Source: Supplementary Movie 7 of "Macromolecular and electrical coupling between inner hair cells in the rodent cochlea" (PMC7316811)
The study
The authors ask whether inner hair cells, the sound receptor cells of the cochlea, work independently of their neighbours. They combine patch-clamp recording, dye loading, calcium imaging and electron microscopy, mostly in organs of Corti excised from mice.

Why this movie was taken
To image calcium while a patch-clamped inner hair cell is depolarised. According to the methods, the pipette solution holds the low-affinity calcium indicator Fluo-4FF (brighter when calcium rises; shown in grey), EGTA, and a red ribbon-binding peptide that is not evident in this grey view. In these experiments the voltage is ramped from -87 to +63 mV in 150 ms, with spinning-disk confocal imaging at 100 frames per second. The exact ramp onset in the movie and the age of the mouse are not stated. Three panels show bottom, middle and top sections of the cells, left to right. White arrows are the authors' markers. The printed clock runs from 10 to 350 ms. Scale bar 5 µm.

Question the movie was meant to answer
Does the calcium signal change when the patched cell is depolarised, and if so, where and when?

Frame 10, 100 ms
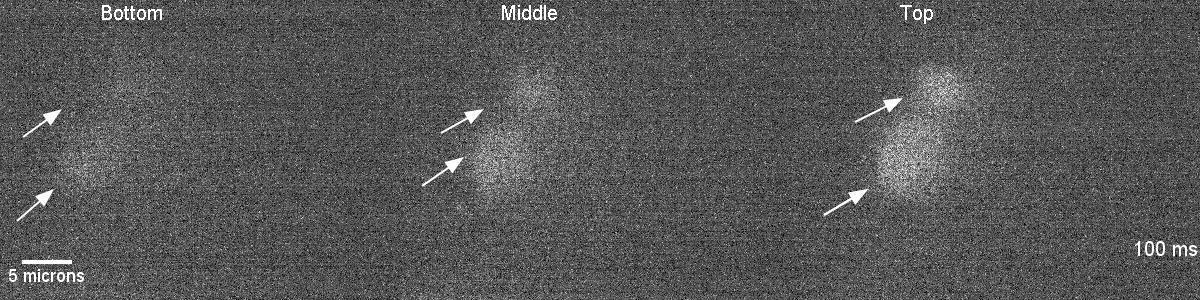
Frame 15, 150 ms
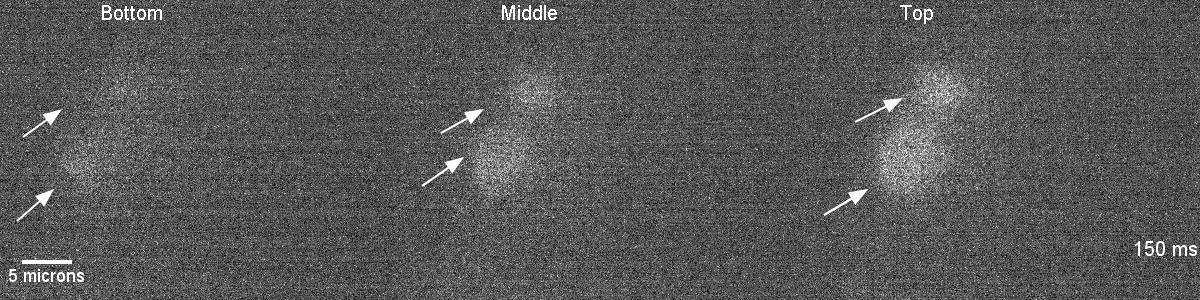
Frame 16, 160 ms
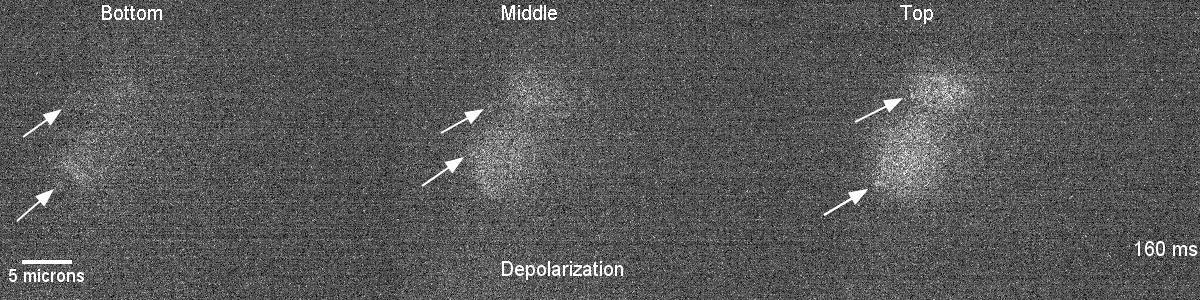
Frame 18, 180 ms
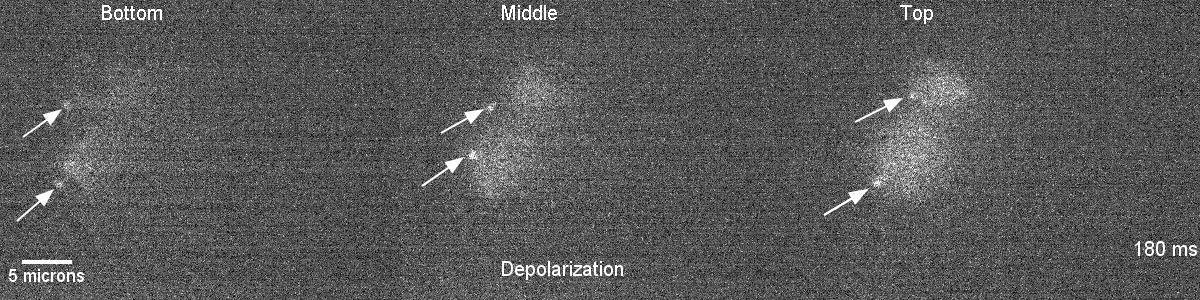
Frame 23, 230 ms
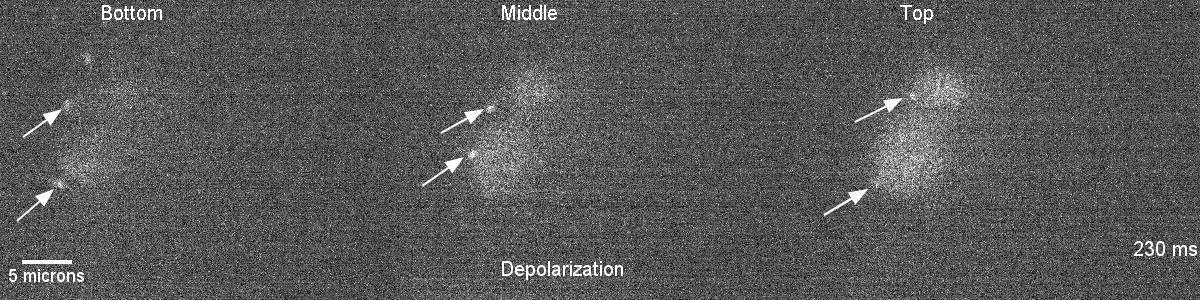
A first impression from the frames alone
Separate calcium spots switch on in both bodies within about one 10 ms frame when one cell is patched. Seen: all marked sites are silent to 150 ms. Faint rises appear at some sites of both bodies at 160 ms, and all six sites show spots at 170-180 ms while the cell interiors barely change. Established: calcium entry through CaV1.3 channels is local, and EGTA limits its spread. Inference: calcium diffusing from one cell could not light distinct membrane spots on the other this quickly, so depolarisation probably crosses a low-resistance path. This challenges the view that each cell signals alone. The authors already propose coupling, so the result is important rather than new.

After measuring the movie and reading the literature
Linked ear cells take up calcium together
When one sound-receptor cell was driven electrically, separate calcium spots lit up in it and in its neighbour within about one to two 10 ms frames, which fits the electrical link that the authors already report and plot.

Inner hair cells turn sound into voltage, and voltage opens calcium channels at their synapses. Does driving one cell open channels in its neighbour?

First, what is missing. The neighbour's voltage was not recorded here, this pair has no electron microscopy, and no other movie images calcium during depolarisation. The mechanism is inferred.

What is seen, in one pair over three separate sweeps: all six marked sites are flat to 150 ms. At 160 ms five of six exceed the 97.5th percentile of random places, three of six the 99.5th; one is not yet on. At 170 ms six of six are on. Averaged over sections, the lower body's half-rise differs from the upper's by -0.1 ms (-3.9 to 3.4), and a test delay of 5 ms inserted into the data is detected. Drift and repeated frames do not explain this.

The spots are about 0.3 µm wide (sigma), with dark midpoints in three of three sections. Calcium spreading from one cell would leave a gradient. The neighbour probably opened its own channels, which needs its own depolarisation. The interiors are not wholly quiet: the bottom lower body rises about 4 SD, where extra spots appear.

By the methods the stimulus is a slow ramp, 1 mV/ms. Matched onsets show similar voltages near activation, within roughly 4-8 mV; they do not time the transmission. The printed label cannot be the ramp start, since spots would then be half up near -70 mV.

The paper reports this. Its text cites this movie, Fig. 7c plots patched and coupled cells, Fig. 3 shows junctional current in three of three dye-coupled pairs and almost none in three uncoupled ones, and eight of eight rows of Supplementary Fig. 10 mark signals in both patched and coupled cells. The spot pattern matches its first row, a P26 pair with the pipette on the upper cell. Equal resting indicator brightness does not favour that assignment.

One feature was not seen in the figures: marked upper spots fall about 30 ms later in three of three sections. Voltage loss in the follower would do the reverse, and three of four unmarked upper sites fall early, so it is not a property of the whole cell. Active zones are known to differ in activation voltage (PMC7917556); whether that explains decline times is untested.

Verdict: a real observation, a sound inference, and the source paper's own conclusion. A recording of the neighbour's voltage during the ramp would settle direct depolarisation.

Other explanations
Calcium diffusing from the patched cell: about 1%. It predicts a gradient; 3 of 3 midpoints are dark and the neighbour's spots are as bright or brighter.
Both bodies are one cell: about 2%. The figure outlines two IHCs with the pipette on one; no EM of this pair.
Both cells depolarised directly, by potassium or pipette contact: about 3%. Cs and TEA solutions, 2.8 mM external potassium; pipette drawn on the upper cell only. In the P24 row, dashed cells patched earlier carry no arrowheads, a weak control because their health is unknown.
Out-of-focus light: below 1%, as spots are compact and separately placed.
For the later fall of upper marked spots: voltage loss or less EGTA in the coupled cell would prolong the lower spots, the opposite of what is seen, if the figure match is right. Differences among active zones or calcium clearance fit better (about 70%, untested). Clipping would broaden the lower middle spot, so it does not explain the effect.

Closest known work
PMC7316811 (opened, the source): same finding with more cells and the same conclusion. Left over: per-site timing of this one pair.
PMC7917556 (opened, passages): same ramp and 100 Hz spinning-disk imaging with Rhod-FF in mouse IHCs; active zones differ in voltage dependence of calcium influx (V1/2 -41 ± 6 mV, 55 synapses, 34 IHCs). No coupled cells in the passages read; it does not report a decline-time difference there.
PMC5773603 (abstract in search only): calcium imaging at single IHC active zones.
Searches on hair-cell coupling returned no other paper reporting it.

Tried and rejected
Voltage loss in the coupled cell as the cause of the later upper fall: rejected, since the figure match makes the upper cell the patched one and 3 of 4 unmarked upper sites fall early. Calcium bridge between spots: none in 3 sections. Drift, repeated frames, clipping, random-site null and added-delay control were run. Reading ramp voltage from the printed label: rejected, as the label does not fit the ramp start.

